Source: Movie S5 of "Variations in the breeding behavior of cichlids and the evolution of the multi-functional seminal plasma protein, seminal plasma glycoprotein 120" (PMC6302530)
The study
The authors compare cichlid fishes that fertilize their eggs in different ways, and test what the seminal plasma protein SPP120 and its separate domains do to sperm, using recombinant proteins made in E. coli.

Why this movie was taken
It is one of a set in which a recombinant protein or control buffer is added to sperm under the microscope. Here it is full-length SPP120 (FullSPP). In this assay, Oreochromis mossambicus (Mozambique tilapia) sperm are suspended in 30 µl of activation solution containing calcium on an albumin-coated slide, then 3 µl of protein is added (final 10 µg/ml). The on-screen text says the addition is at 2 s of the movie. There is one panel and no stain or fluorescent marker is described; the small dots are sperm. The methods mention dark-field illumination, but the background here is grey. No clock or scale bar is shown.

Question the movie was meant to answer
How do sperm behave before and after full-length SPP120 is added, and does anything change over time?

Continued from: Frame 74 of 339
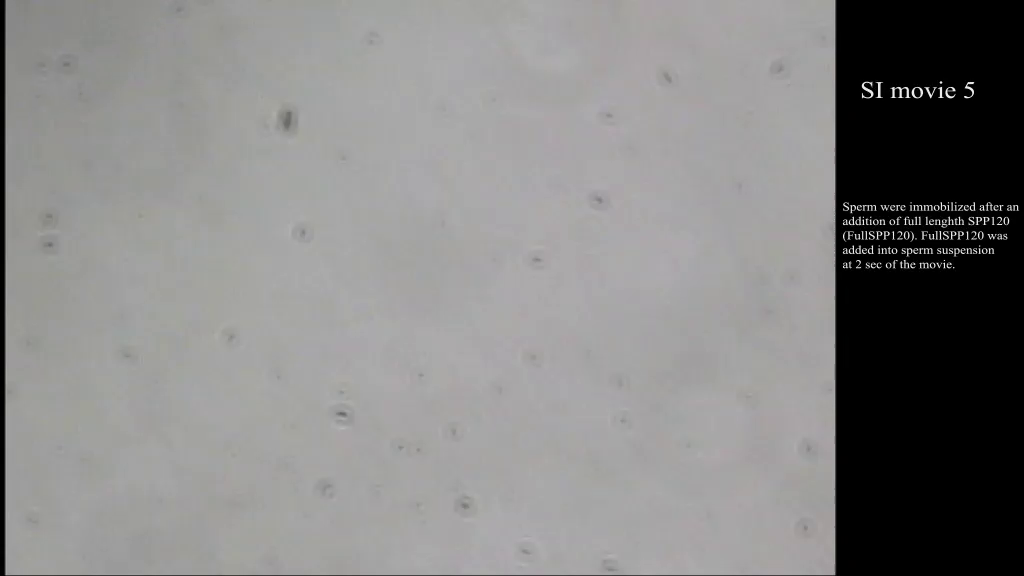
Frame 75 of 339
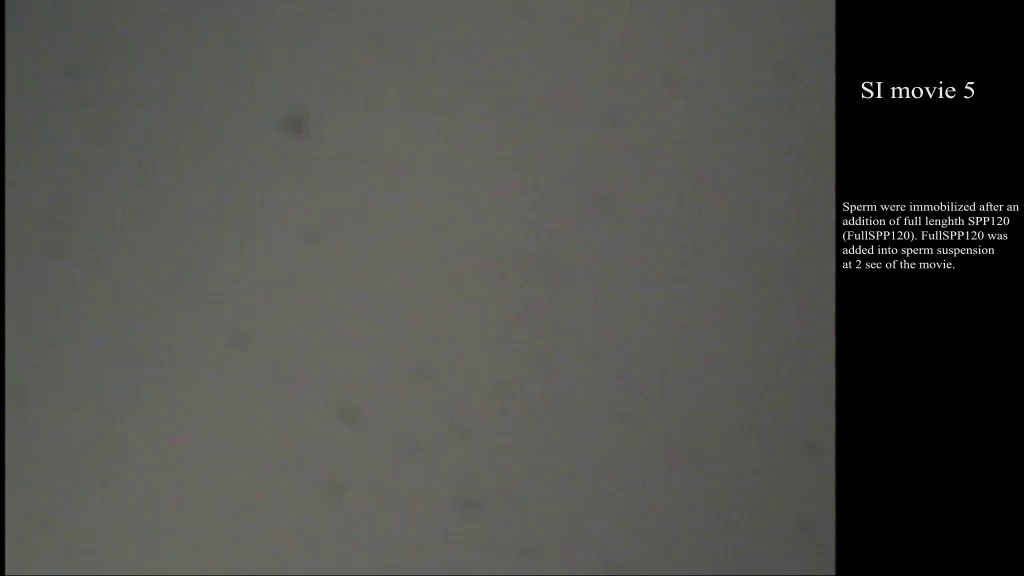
The sperm still show no readable response to SPP120, because no heads can be made out as the whole field darkens within one frame. The specks in the optics blur and shift slightly together, so the pipette or moving liquid is probably still blocking or bending the light. The caption's statement that sperm were immobilized is the authors' result, and nothing seen so far confirms it.

Out of sight, the incoming drop is probably changing more than the protein level. At about a tenth of the suspension volume, it could slightly shift the calcium and osmotic conditions that support tilapia sperm motility, and its flow could push cells about. If the heads return motionless, SPP120 acting at the sperm surface would be one explanation. The authors' companion movie with Tris buffer speaks to the others: there the light is disturbed in the same way, and the heads afterwards keep changing places to the end.

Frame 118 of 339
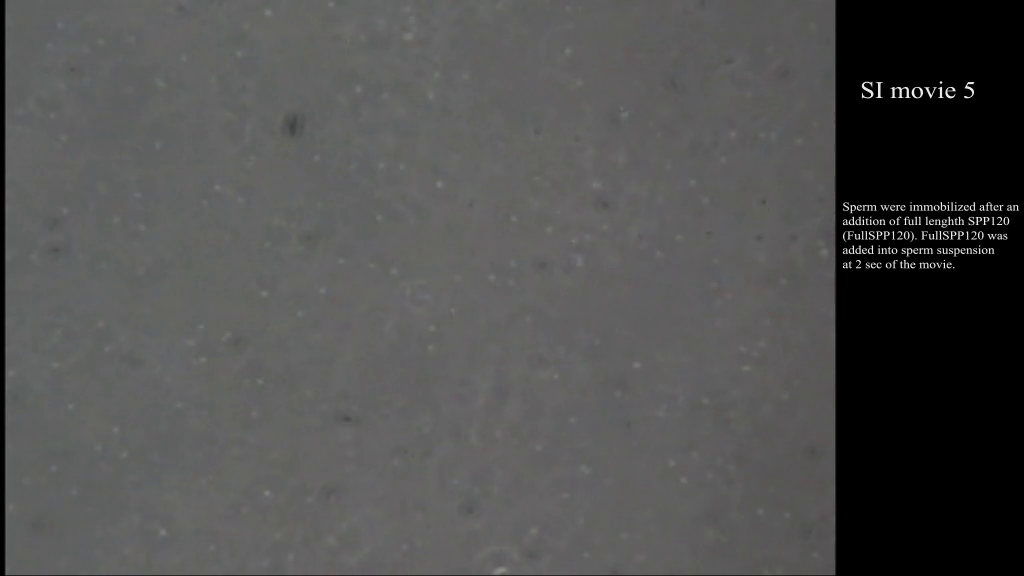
Many sperm are still swimming after the stated addition time, so full-length SPP120 has not brought the whole population to a stop out of sight. Scattered heads are back in view for most of this interval, and early on about three-quarters or more of those that can be followed travel fast, near 20 head widths per second at 30 frames per second. Neighbours go in unrelated directions, which points to flagella driving separate cells more than to a shared current.

The balance is beginning to change. By the end of the interval the fast movers are nearer three-fifths, and about a quarter of the followed heads hold their places. Cells may be starting to stop, but the heads are small bright points here and not the dark dots seen before the addition, so the focus is at a different level and the mix of cells in view may differ too.

The sperm remain mostly single, with only small, passing close groups and no growing clumps, so strong aggregation has not occurred within about 1.9 seconds of the stated addition. If SPP120 acts at the sperm surface, uneven mixing and time to bind could leave some cells swimming while others slow.

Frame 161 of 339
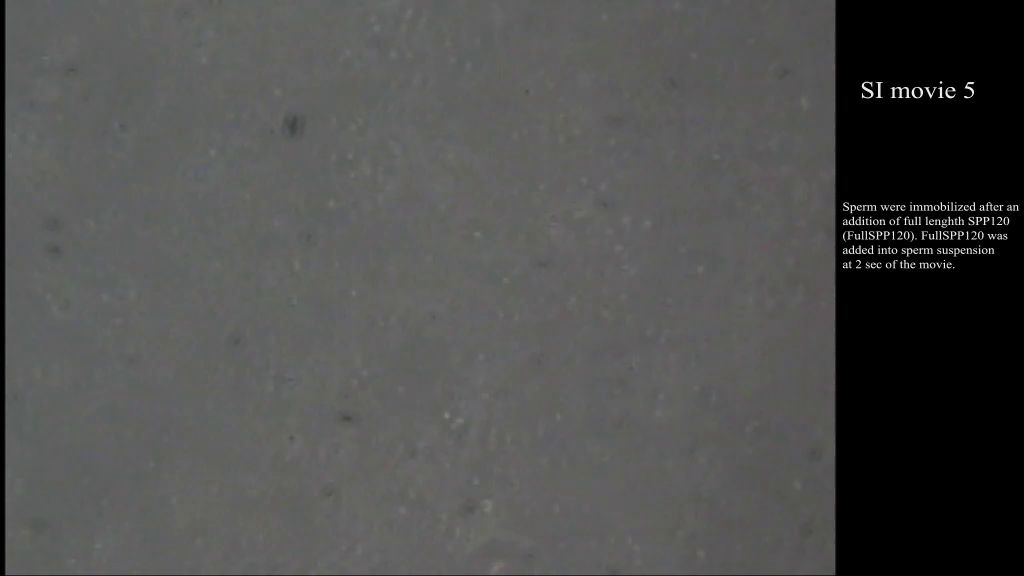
The sperm are stopping in growing numbers. Among heads that can be followed, the fast movers fall from about half early in this interval to about a fifth by its end, while those barely moving rise from about a quarter to two-thirds. The heads fade together midway until almost none can be seen, with little change in background brightness and a few small dark points appearing, so the cells have probably moved through focus. This loss of view is not evidence of lysis or arrest.

When heads return, from about 3.1 seconds after the stated addition at 30 frames per second, most keep their arrangement from frame to frame until they fade again. Neighbours that swam or were stirred would not. This fits SPP120 suppressing flagellar propulsion within a few seconds. However, more heads are in view than before the fade, so some lie at another depth, and cells that were already still could account for part of the change.

A loose group of faint heads near the lower centre is too brief to call SPP120-driven clumping. Neither SPP120 binding nor the flagella themselves can be seen.

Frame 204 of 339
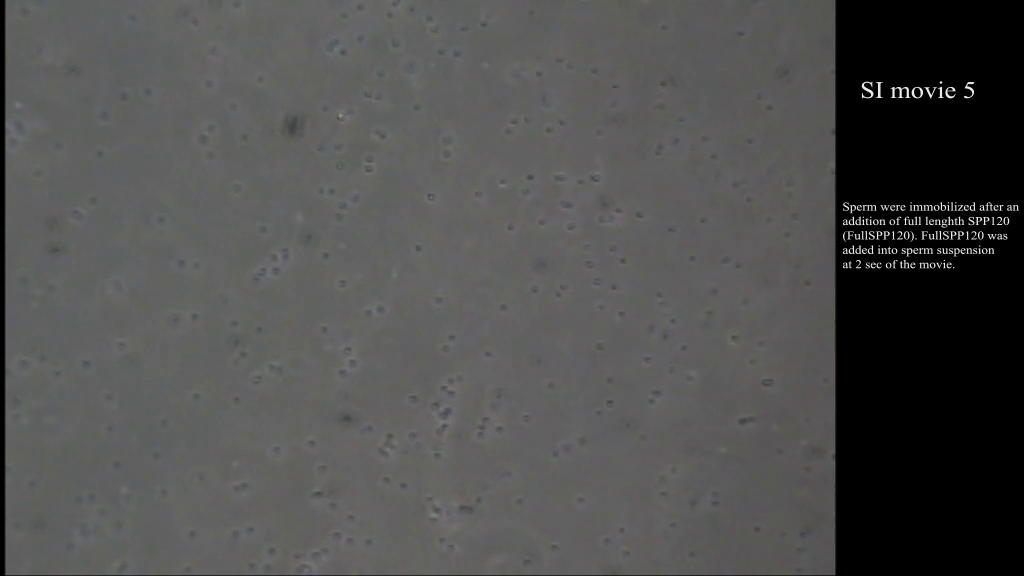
Most visible sperm have now stopped swimming. A layer of dark heads comes into focus, and the same singles, pairs and short rows stay recognizable for about a second, up to roughly 4.8 seconds after the stated addition if playback is 30 frames per second. Their arrangement matches the bright heads that faded at the end of the last interval, so these are largely the same cells seen through a change of focus, and the arrest was already under way then. Only about one in twenty or fewer of the followed heads still move fast, against about two-fifths in a similar view before the addition.

Once in focus, the heads slide together by about two head widths, so they are being carried and are not propelling themselves. This fits SPP120 stopping flagellar propulsion, perhaps by acting at the sperm surface, but weak beating that moves no head would go unseen. About half of the heads were already still before the addition, so not all of this stillness is new.

The loose group near the lower centre, which I called too brief to interpret, now persists. Most heads remain separate, and any SPP120-driven gathering is at most local.

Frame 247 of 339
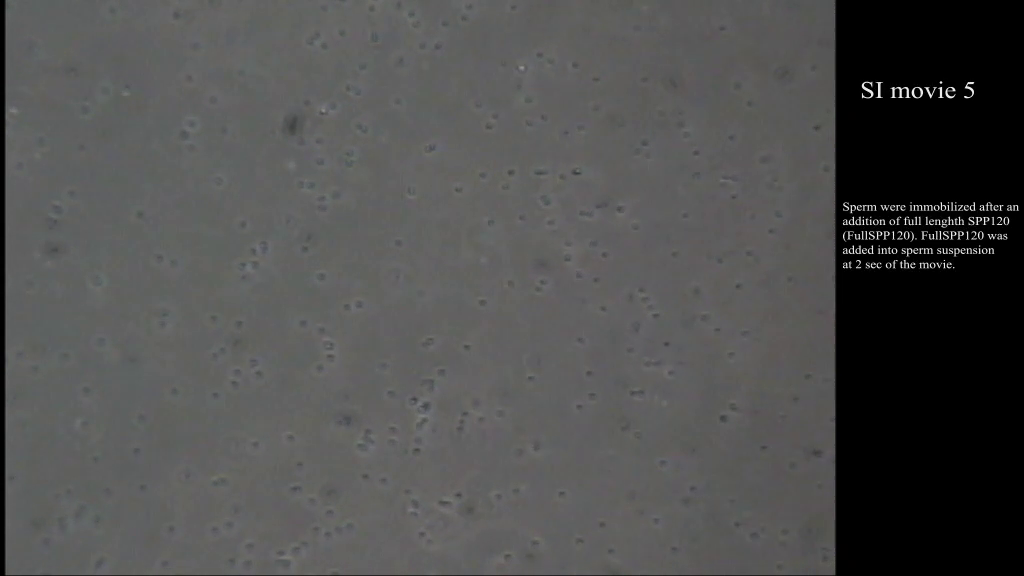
The sperm are now carried passively as a population instead of swimming: over about 1.4 seconds, to roughly 6.2 seconds after the stated addition at 30 frames per second, nearly all visible heads slide slowly and steadily the same way, by three to four head widths, while keeping their spacing. The same loose row, pairs and lower-centre group stay recognizable.

Independently beating flagella would send neighbours in different directions, so this supports loss of effective propulsion in most visible cells, as expected if SPP120 suppresses flagellar beating. The drift is probably gentle flow carrying loose cells, although slide movement could carry stuck ones; the fixed specks lie in the optics and cannot separate the two. A few heads change outline, perhaps by tumbling or weak residual beating.

No new large clumps form, so stopping does not require mass aggregation here. The authors' companion movie with buffer alone shows heads still changing places long after its disturbance, which makes the buffer an unlikely cause, but how SPP120 acts remains unresolved.

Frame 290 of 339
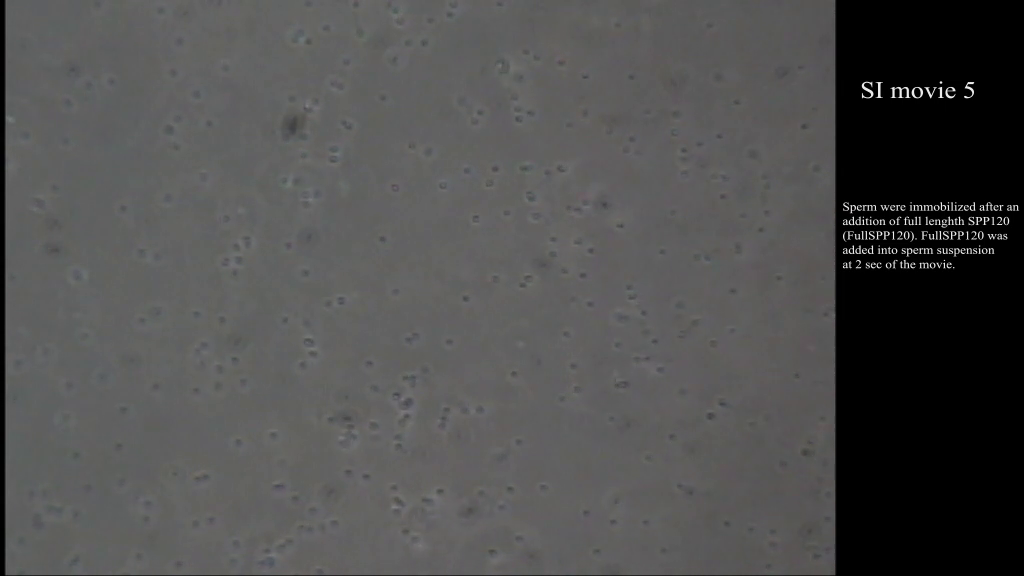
The sperm remain immotile as a population, with no sign of recovered swimming up to about 7.7 seconds after the stated addition, assuming 30 frames per second. Nearly all visible heads slide together by about two head widths, while the loose row, the pairs and the lower-centre group keep their arrangement. If heads are roughly 2 µm wide, this is only a few micrometres per second, far slower than the cells that swam earlier in this movie, so it fits passive transport. The arrest therefore lasts at least some 4 seconds, as expected if SPP120 keeps flagella from propelling the cells, although weak beating would go unseen.

A few heads change outline or brightness without leaving their neighbours, probably by tilting or shifting slightly in depth. The groups neither grow nor recruit passing cells, so SPP120 is not visibly building clumps here. Stillness alone cannot tell reversible quieting from exhaustion or death.

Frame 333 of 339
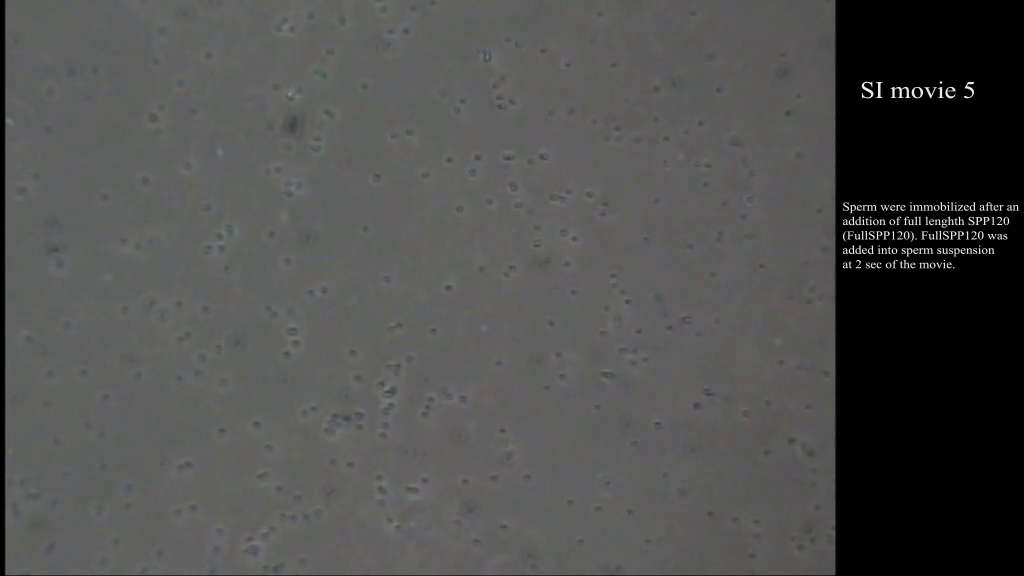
The sperm remain without effective propulsion to about 9.1 seconds after the stated addition, assuming 30 frames per second, so no recovery follows in the roughly 6 seconds since most heads first held their arrangement. Most visible heads again slide together by about three head widths, keeping their rows and pairs. At least one faint bright point travels the same way but faster, probably a particle or cell in quicker liquid at another depth. This favours gentle flow over slide movement, and so loose, carried cells over stuck ones.

One close pair turns slowly as it drifts, which could be tumbling or weak residual beating. Some heads near the lower centre lie close together, but they have drifted there as a set and are not a new clump.

SPP120 may be keeping the flagella from driving the cells forward, with little aggregation. The movie does not show whether this is reversible, and the disturbed addition leaves the exact onset open.

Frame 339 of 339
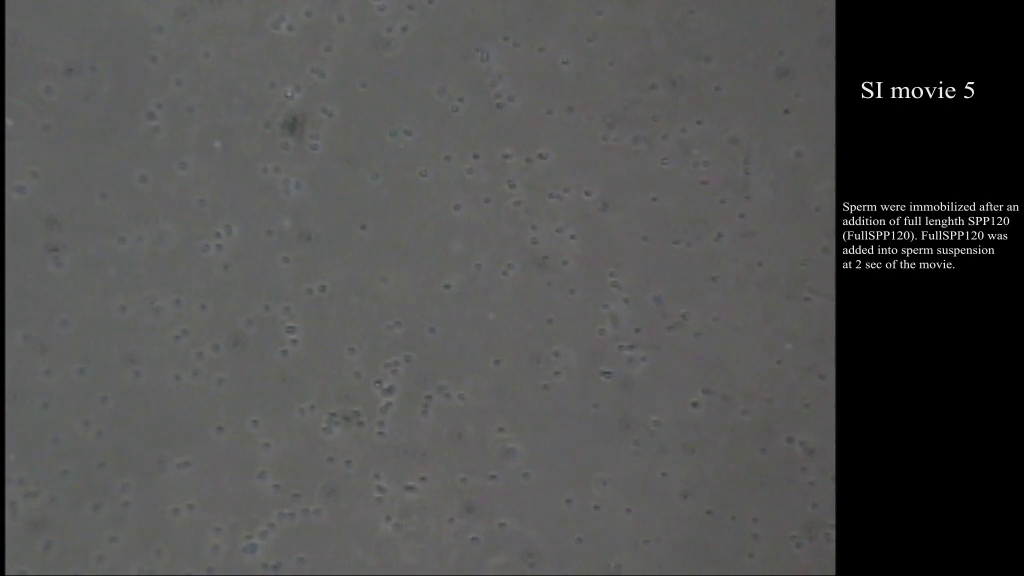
Most sperm remain without effective propulsion as the movie ends, about 9.3 seconds after the stated addition if playback is 30 frames per second. In this last fifth of a second the dark heads slide together by well under one head width, and their rows, pairs and lower-centre group stay intact, so neither recovered swimming nor new clumping appears.

The faint bright points behave differently. A few move one or two head widths, and not in one direction: one goes against the drift of the heads. This weakens my earlier idea that such a point was simply carried in quicker liquid. They could be a few weakly motile sperm at another depth, small particles or local eddies.

Overall, the population goes from a mixture, with about two-fifths of the followed heads swimming before the addition, to almost uniform passive drift, with about one in a hundred still moving fast. The authors' companion movie with buffer alone shows no such stop. This fits full-length SPP120 silencing most flagella without aggregating the cells here, perhaps through the sperm surface, but the mechanism and reversibility are not shown.

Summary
Tilapia sperm swim when dynein motors burn ATP to bend the flagellum. Other work links activation to osmotic change and calcium signalling. Full-length SPP120, a seminal plasma protein, was added to ask whether it stops activated cells. Times assume 30 frames per second.

Until about 1 s, about two-fifths of the heads that can be followed swim in unrelated directions, while just over half barely move. From about 1.0 to 2.5 s, around the stated addition at 2 s, the liquid is stirred and the heads repeatedly vanish and return together as the light and focus are disturbed. When heads return, three-quarters or more of those that can be followed are fast, at about 2.5–3.3 s. That share falls to about half by 4.1–4.5 s and a fifth by 5.1–5.3 s, when most heads hold their arrangement.

The same arrangement reappears as dark heads once focus settles, near 5.7 s. Until the end at 11.3 s these cells drift slowly together, without visible recovery. SPP120 may be silencing flagella through the sperm surface, but binding and beating are not visible.

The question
The movie largely answers this. Before addition (frames 1 to about 29), swimming and still sperm are mixed. Late in the movie (frames 172–339), nearly all visible heads keep their spacing and drift together, with one in twenty or fewer still moving fast. Change over time is therefore clear, and it agrees with the authors' caption. The loss of swimming is spread over frames 76–159, although the focus also changes, so part of the trend may come from different cells being in view. Frames 30–75 hide the addition itself. The movie has no buffer control of its own, but in the authors' companion movie with Tris buffer (Movie S9) a similar disturbance is followed by heads that keep changing places to the end. This makes stirring and buffer unlikely causes. Whether the stop is reversible is not shown.

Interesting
1. The sperm stop over about two seconds and not all at once: the fast share falls from about 2–3 s to about 5 s. This could reflect uneven mixing, time for SPP120 to bind and act, or a focus that moves toward still cells. I am fairly sure that swimmers are lost from view, and less sure of the rate. Rapid mixing with fixed focus and high-speed flagellar imaging, against buffer, would test it.

2. Full-length SPP120 stops these sperm without visibly gathering them: short rows, pairs and a loose lower-centre group drift together, but local crowding is about the same as before the addition. The authors' companion Movie S6 shows sperm in large clumps with the same protein. Clumping may need more time, more cells or a higher dose than arrest does. I am fairly confident that clumps are absent here, but not of the reason. Filming one sample for minutes across doses would test it.

3. In the last frames a few bright points move differently from the drifting heads, one against them. They may be sperm that escaped arrest, or particles or eddies. I am confident of the movement but unsure of their identity. DNA staining with tracking at several depths would distinguish sperm, and washing out SPP120 would test recovery.

